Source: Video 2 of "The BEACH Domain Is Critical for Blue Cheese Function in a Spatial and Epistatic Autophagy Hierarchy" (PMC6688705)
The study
The authors examine Blue cheese (Bchs), a Drosophila BEACH-domain adaptor protein related to human ALFY, and its relation to autophagy and neurodegeneration, using larval motor neurons and cultured primary neurons.

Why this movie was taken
To follow Bchs and an autophagy marker live during nutrient starvation. Primary neurons dissociated from third-instar larval brains express, through elav-Gal4, GFP-bchs-1 (green, the longest Bchs isoform) and RFP-Atg5 (red, marker of early autophagic compartments). Neurons were placed in HL-3 saline, without serum or nutrients, at room temperature and imaged immediately. Single merged panel, one focal plane, deconvolved; one image about every 10 min for 4 h (25 frames; clock printed at lower left). Scale bar labelled 10, presumably µm.

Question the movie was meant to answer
How are the Bchs and Atg5 signals distributed in the neuron and relative to each other, and does this change over time in starvation?

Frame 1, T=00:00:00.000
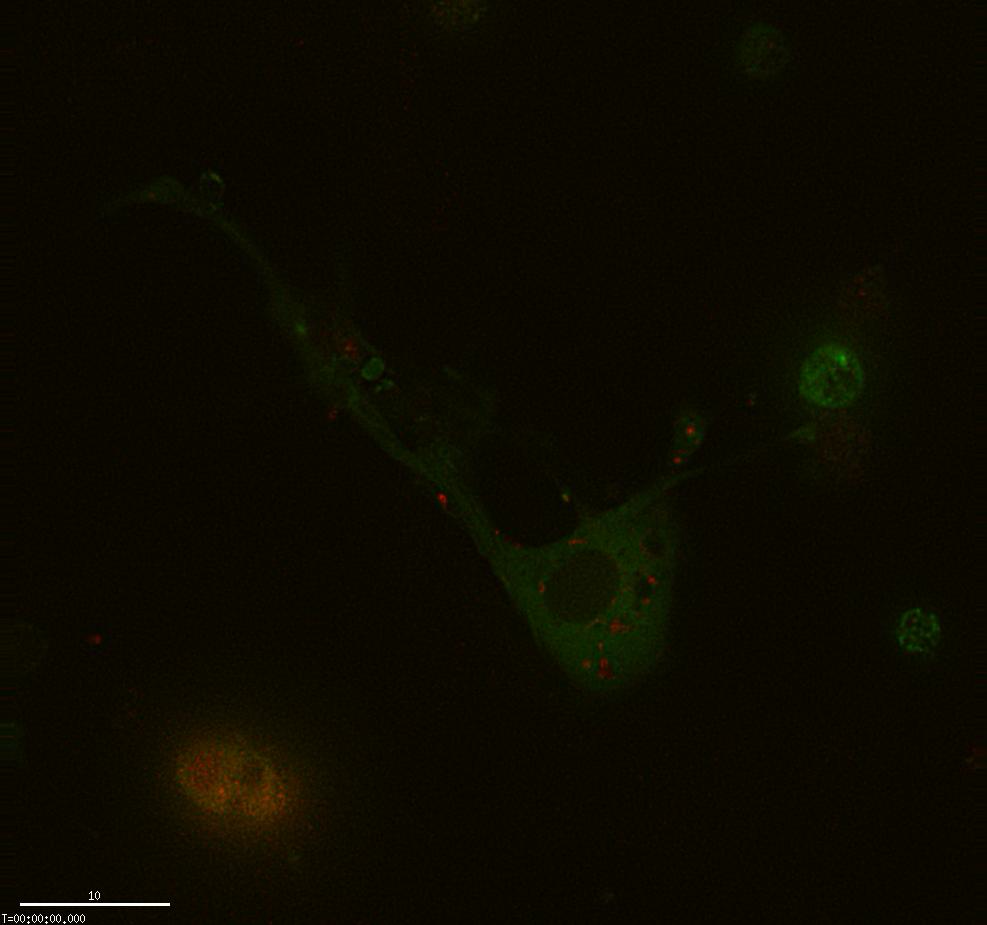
The neuron at the centre starts its starvation with Bchs and Atg5 largely apart. GFP-Bchs is spread through the cytosol of the soma and both neurites, about half as strong in the nucleus, as expected for a very large protein not recruited to any particular membrane. RFP-Atg5 is instead gathered into roughly fifteen spots and short rods. Some lie against the nucleus, others beside it near dark vacuoles, and a cluster at the far end of the soma sits on a small body where Bchs falls to about half its local level. A few more Atg5 spots lie along or beside the longer neurite. Only a speck just outside the soma, perhaps in a fine process, clearly carries both markers.

In other systems, Atg5 joins Atg12 and Atg16 on the growing phagophore, helps attach Atg8/LC3 to lipid, and leaves as the autophagosome closes, so its spots normally mark early compartments. Human ALFY links p62-bound aggregates to Atg5, Atg12, Atg16L and LC3 [PMC4671070]. Nutrient loss usually lowers TOR activity and releases Atg1 to start bulk autophagy; the experiment asks whether that draws Bchs onto Atg5 structures.

Atg5 spots present at time zero probably reflect basal autophagy, dissociation stress or overexpression, rather than a response to starvation. Atg5 on a Bchs-poor body could be an older degradative compartment or an aggregate that shuts cytosol out. The rounded neighbours with mottled signal may be unhealthy or out of focus, so the spread neuron is the better guide.

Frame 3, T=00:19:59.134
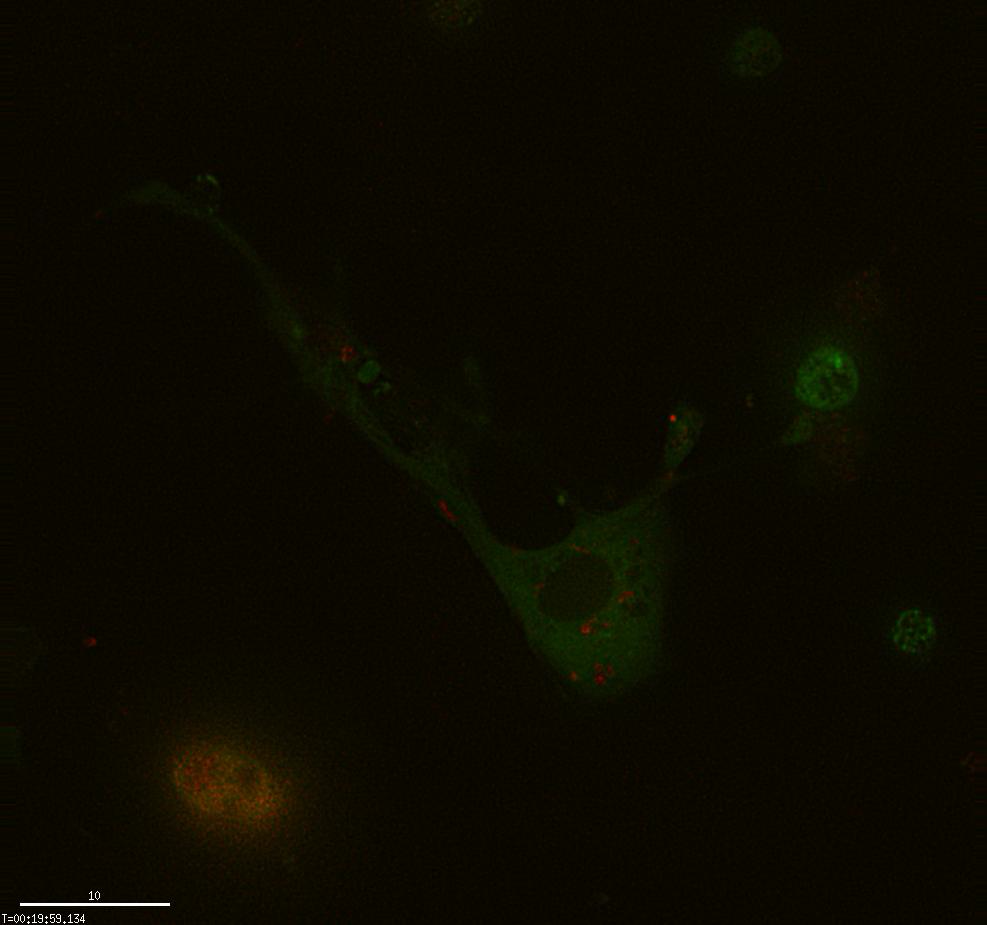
Twenty minutes into starvation, the neuron is rearranging its Atg5 compartments without visibly recruiting Bchs to those in the soma. GFP-Bchs still fills the cytosol of the soma and neurites, with no new spots or rims around the Atg5 structures. The two Atg5 spots that lay by the vacuoles are gone, but a short chain of others now lies between the nucleus and a vacuole. The cluster at the far end of the soma stays on its Bchs-poor body while changing shape. The number of spots does not rise, so a starvation-induced burst of phagophores is not evident.

Along the longer neurite, one compact Atg5 spot of about 1 µm keeps its length for ten minutes, then becomes a rod of nearly 2 µm. This could be a growing or tubular membrane, a structure turning edge-on, or two spots lying together. Movements between images, probably along microtubules, and drift through the single focal plane limit tracking of the others.

The speck outside the soma still carries both markers, although its Atg5 signal has weakened. This is the one place where Bchs and Atg5 stay together from image to image; it could be a shared compartment, an aggregate or membrane debris.

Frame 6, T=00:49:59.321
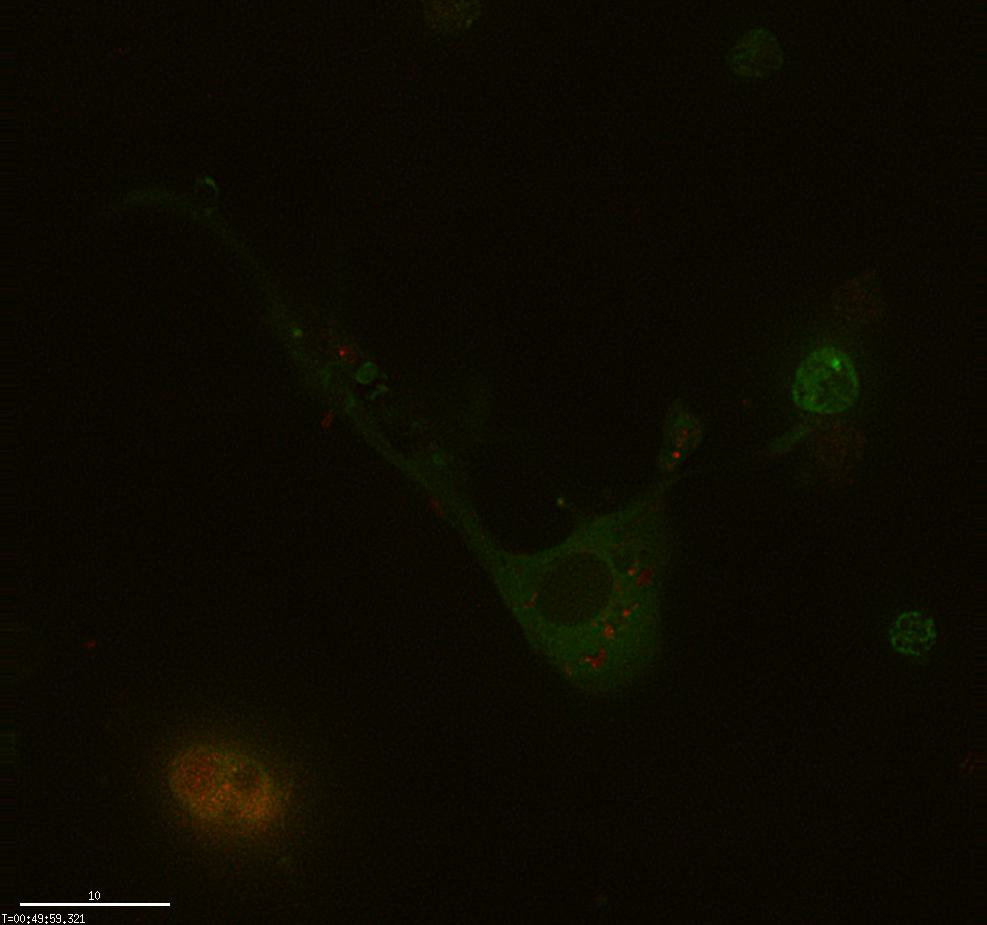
Fifty minutes into starvation, the neuron keeps remodelling its Atg5 compartments, and Bchs in the soma still does not join them. Most Atg5 spots sit in the diffuse Bchs pool, with no Bchs rim or peak. Two larger Atg5 bodies do the opposite: the far-end clump stays on a Bchs-poor patch, and at 50 minutes an Atg5 patch about 1 µm across covers a vacuole near the nucleus, where Bchs is half its surrounding level. Atg5 may have reached a degradative vacuole, or Atg5 membrane may lie against one. Short Atg5 rods lined the nucleus at about 30 min, then gave way to rounder spots and clumps between the nucleus and the far end. Their number varies without a trend, so turnover or redistribution fits better than a burst of new phagophores.

The neurite rod was gone within ten minutes, and only a faint spot returned. This weakens the idea of a steadily growing membrane; Atg5 release or a shift out of focus are both possible. In the swelling on the shorter neurite, Atg5 spots change position between images, probably by transport. One small Bchs spot in the longer neurite has sharpened, without Atg5.

The speck outside the soma carries both markers in every image of this interval, so its overlap is lasting, unlike anything in the soma.

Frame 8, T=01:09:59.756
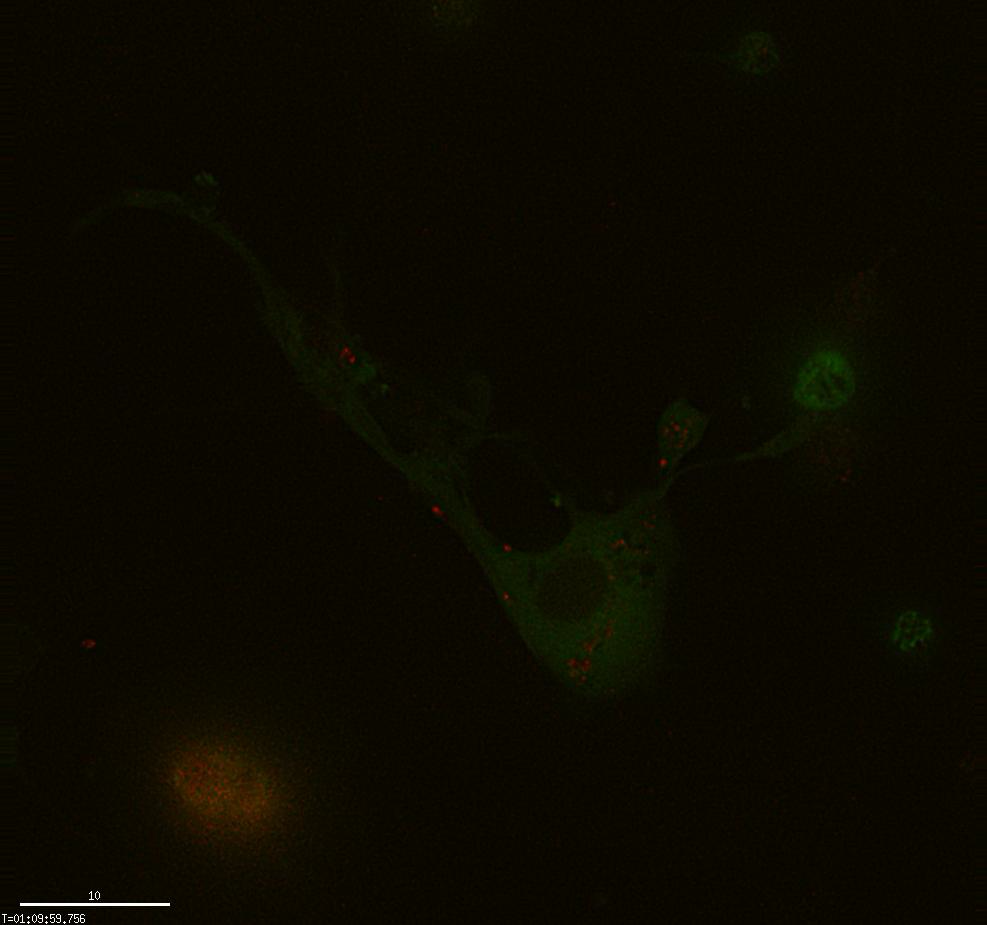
Seventy minutes into starvation, Bchs still fills the cytosol and Atg5 remains on separate compartments in the soma, with no sign that the neuron recruits one to the other. Within the first ten minutes of this interval, the Atg5 patch covering a vacuole beside the nucleus is gone, so that occupation was brief, although single Atg5 spots still lie at the vacuoles' edges. The clump at the far end of the soma contracts on its Bchs-poor patch, then becomes a group of smaller spots.

The last step coincides with a focal shift, probably toward the substrate: cytosolic Bchs dims by about a fifth, the rounded neighbour blurs, and thin processes appear. The new Atg5 spots along the base and edge of the longer neurite and at the nearby soma edge, and the finer ones in the swelling, may therefore be existing compartments coming into view rather than new phagophores. Loss of the neurite's Bchs spot is equally uncertain.

This plane also shows a fine process arching between soma and longer neurite. The double-labelled speck lies on it. The speck carries strong Atg5 at 60 minutes and less at 70, a drop that the focal shift could explain as well as Atg5 release.

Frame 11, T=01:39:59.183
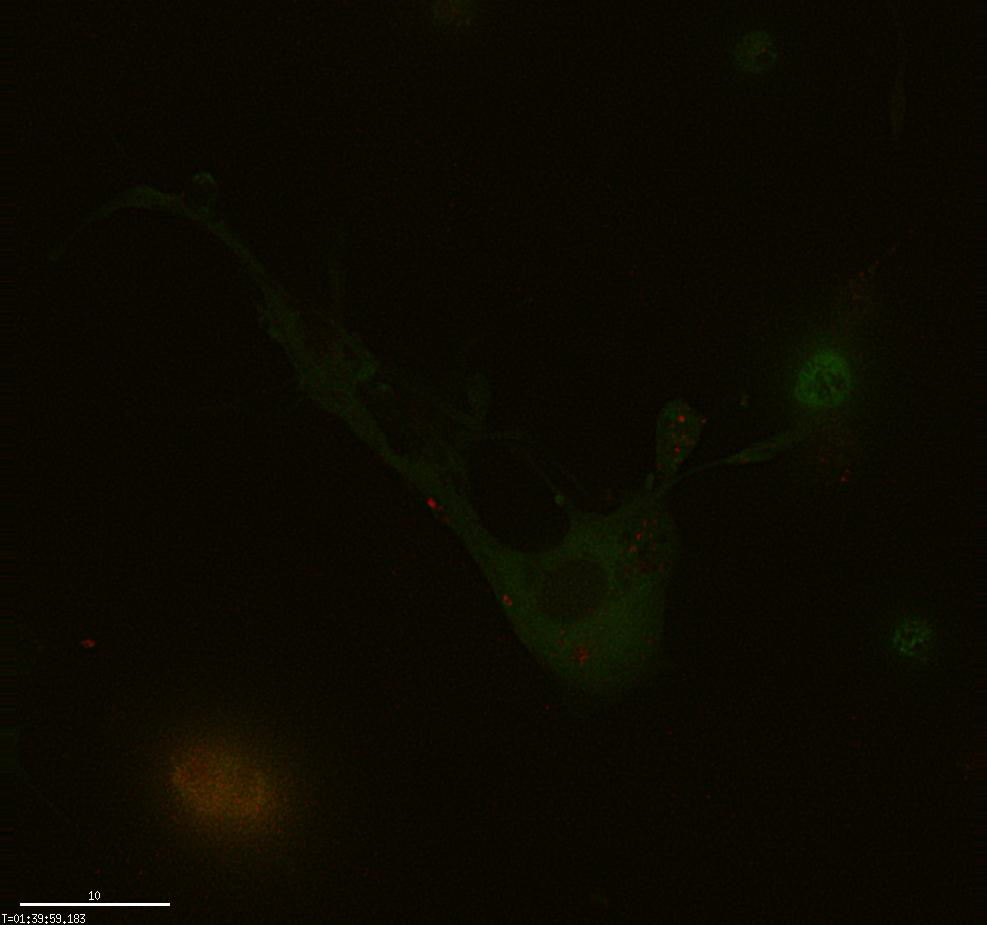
By 100 minutes, the neuron's Atg5 compartments behave in two ways, and Bchs joins neither. Beside the longer neurite's edge, one Atg5 spot holds almost the same place throughout, changing only between compact and short-tailed shapes. At the nearby edge of the soma, the spot is nearly lost at 80 minutes, then is bright again within about 0.5 µm of its former place at 90 and 100. These may be anchored, long-lived assemblies of overexpressed Atg5, since phagophores in other cells usually lose Atg5 as they close; the gap at 80 could be focus, or release and reloading.

Elsewhere Atg5 turns over or moves. The group at the far end of the soma breaks into faint specks, then gathers into one clump on a Bchs-poor patch. A bright rod appears near the vacuoles at 90 minutes and gives way to several spots, so Atg5's association with that region recurs. The Atg5 pair farther along the longer neurite fades away, by release, transport or loss of focus.

Bchs stays diffuse in the soma, and the speck on the fine process now shows mainly Bchs. The soma holds about ten Atg5 spots per image, fewer and fainter than before the focal shift. An isolated spot outside the neuron keeps its brightness, so bleaching alone is unlikely; the changed plane could account for the loss.

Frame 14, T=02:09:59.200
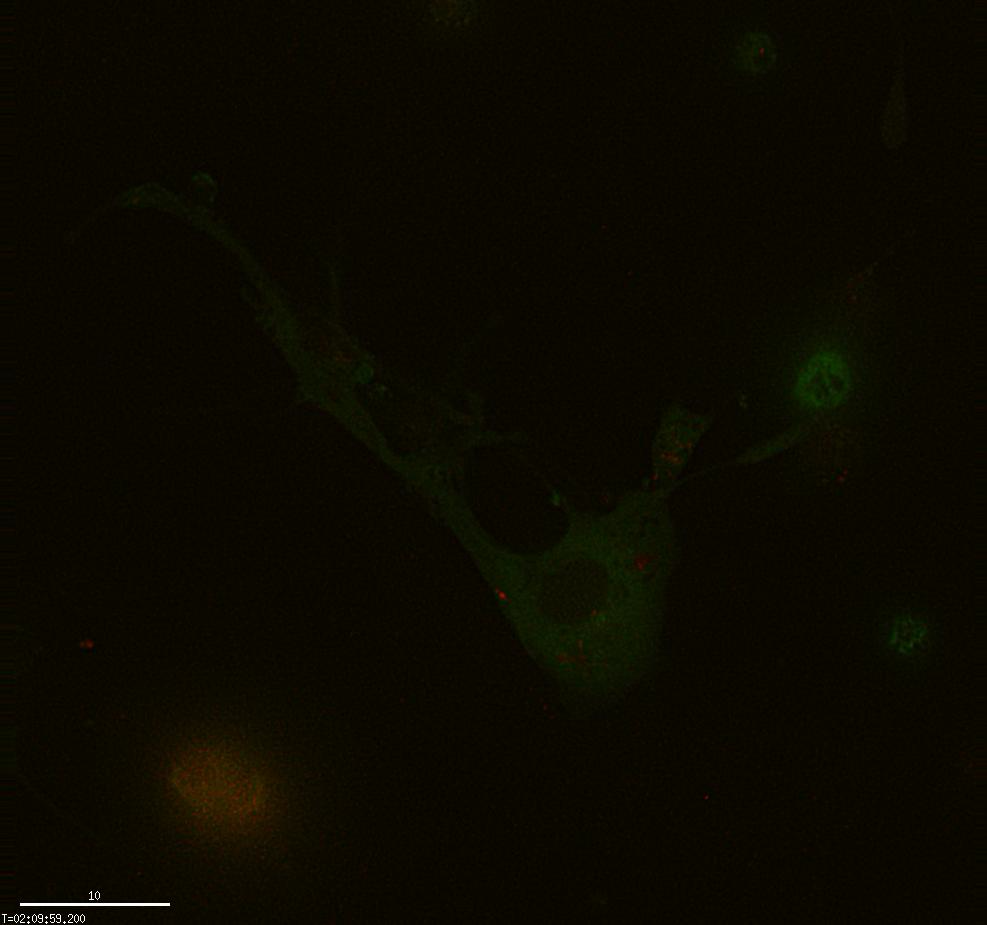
At 130 minutes the neuron is still redistributing Atg5 without steadily drawing Bchs to it. The Atg5 spot beside the longer neurite persists to 110 minutes, then is gone at 120 and 130. Its partner at the soma edge dims strongly at 110 but returns bright at almost the same place, the second time it has dipped and come back. A fixed site that loads and loses Atg5 would fit, as would brief focus loss.

Near the vacuoles, scattered Atg5 spots give way to one patch that stays for all three images. Bchs there falls to about 40% of its surroundings, so Atg5 covers or fills a vacuole for at least 20 minutes, much as one was briefly covered at 50. Delivery into a degradative vacuole is possible, but membrane above or below it could look the same. The far-end clump disperses, then reappears as thin, short rods, perhaps elongated membranes or aligned small spots.

At 120 minutes, a faint Bchs-enriched patch appears between nucleus and far end, close to Atg5 spots. By 130 it has tightened into a small bright Bchs spot beside the nucleus, with an Atg5 spot about 0.6 µm away. They are neighbours rather than one structure, so this is contact at most. The soma now holds seven to ten Atg5 spots, fewer than at the start.

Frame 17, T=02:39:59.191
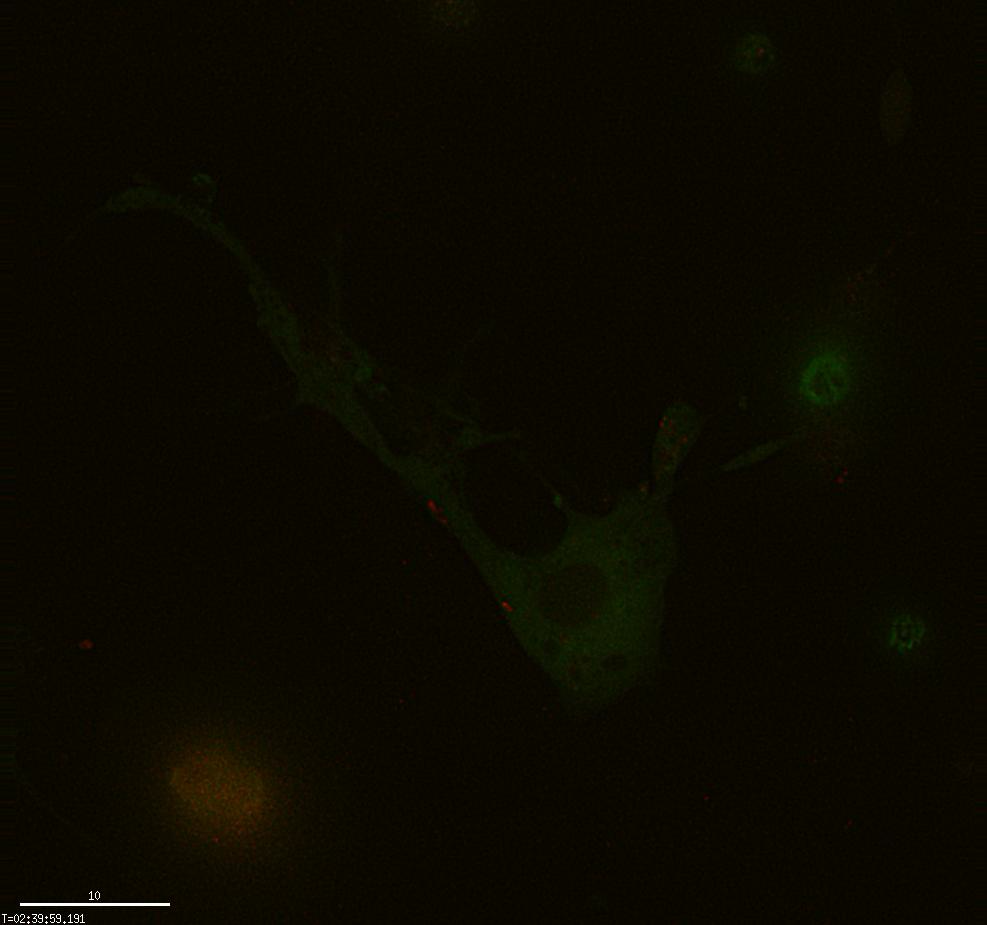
By 160 minutes, the neuron has kept one Atg5 structure at the soma edge while the rest of its soma Atg5 largely disappears, and Bchs still fills the cytosol without concentrating on it. The edge structure stays within about 1 µm for the whole interval and lengthens from a compact spot into a short rod, which makes a long-lived Atg5 assembly more likely than one ordinary phagophore. A small Bchs spot beside the nucleus is visible again at 150 minutes without Atg5 on it.

The patch over the vacuole beside the nucleus is gone within ten minutes, leaving dark vacuoles visible there. At the far end, Atg5 gathers, then lies against two Bchs-excluding vacuoles at 150 minutes and fades to weak specks by 160, while the vacuoles remain. They could be swollen endolysosomes or autolysosomes, but without a lysosomal marker, or proof that they did not just enter focus, this is a guess. By 160 the edge rod is the only strong Atg5 structure left in the soma. Release of Atg5 from many compartments would do this, but so would their leaving the plane.

A bright, elongated Atg5 pair appears along the longer neurite only at 160 minutes, by transport, assembly or refocusing. A small Bchs-containing bleb beside the swelling's base also carries Atg5 at 160, but not at 150.

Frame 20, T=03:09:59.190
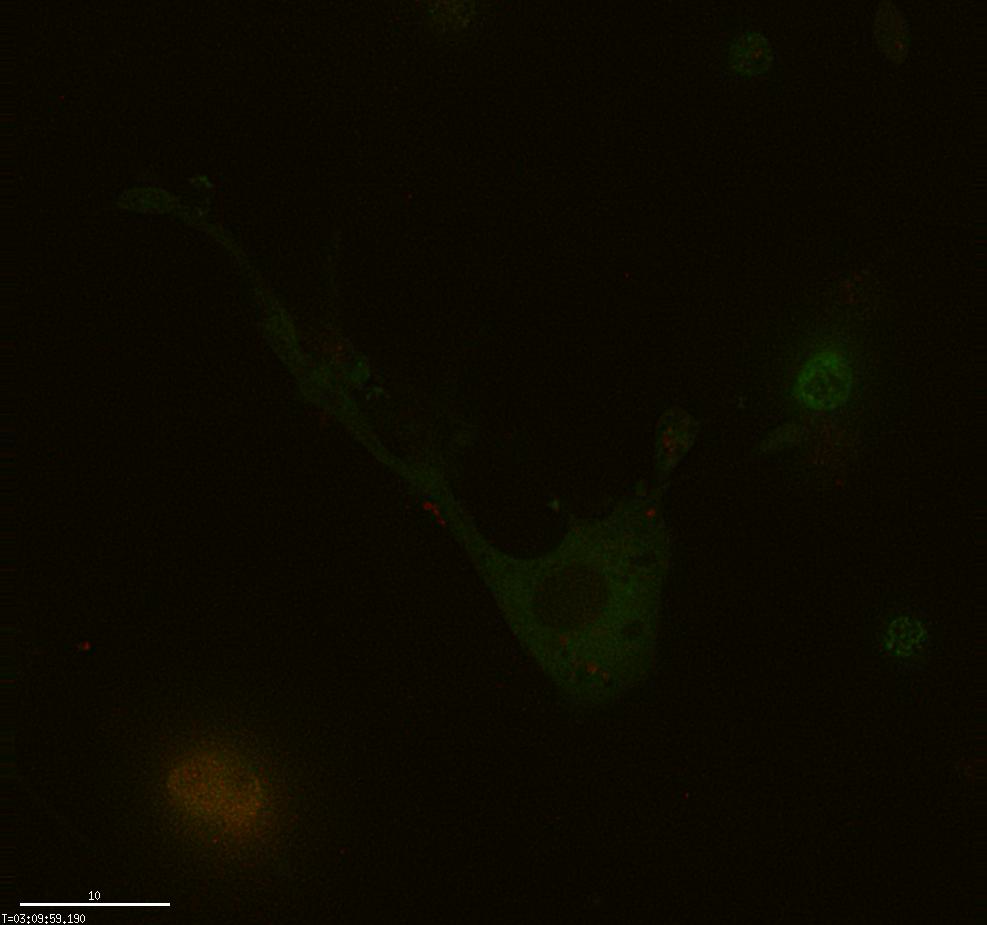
By 190 minutes, the neuron still keeps Bchs diffuse in its cytosol, without rims or lasting peaks on Atg5, and its soma holds only three or four Atg5 spots per image. The bleb beside the swelling's base keeps its Bchs but shows little Atg5 from 170 minutes on, so the overlap there did not last. The bright Atg5 spot at 170 is a separate one, more than 1 µm away in the swelling's base.

The long-lived Atg5 structure at the soma edge shrinks to a spot, becomes two-lobed at 180, then is gone. It may have released Atg5, moved or left focus; its earlier dips and returns argue against calling this final. The pair along the longer neurite persists, separating into spots and ending as a short chain, as expected of several compartments clustered together rather than one membrane.

In the swelling, Atg5 spots regroup, and a bright one appears just inside the soma at 190, possibly delivered from the neurite. Others flank a persistent vacuole at 180, then cluster at the far end, so vacuole contact is again temporary.

Fine processes fade and the longer neurite looks thinner; retraction is possible, but a focal shift could do the same.

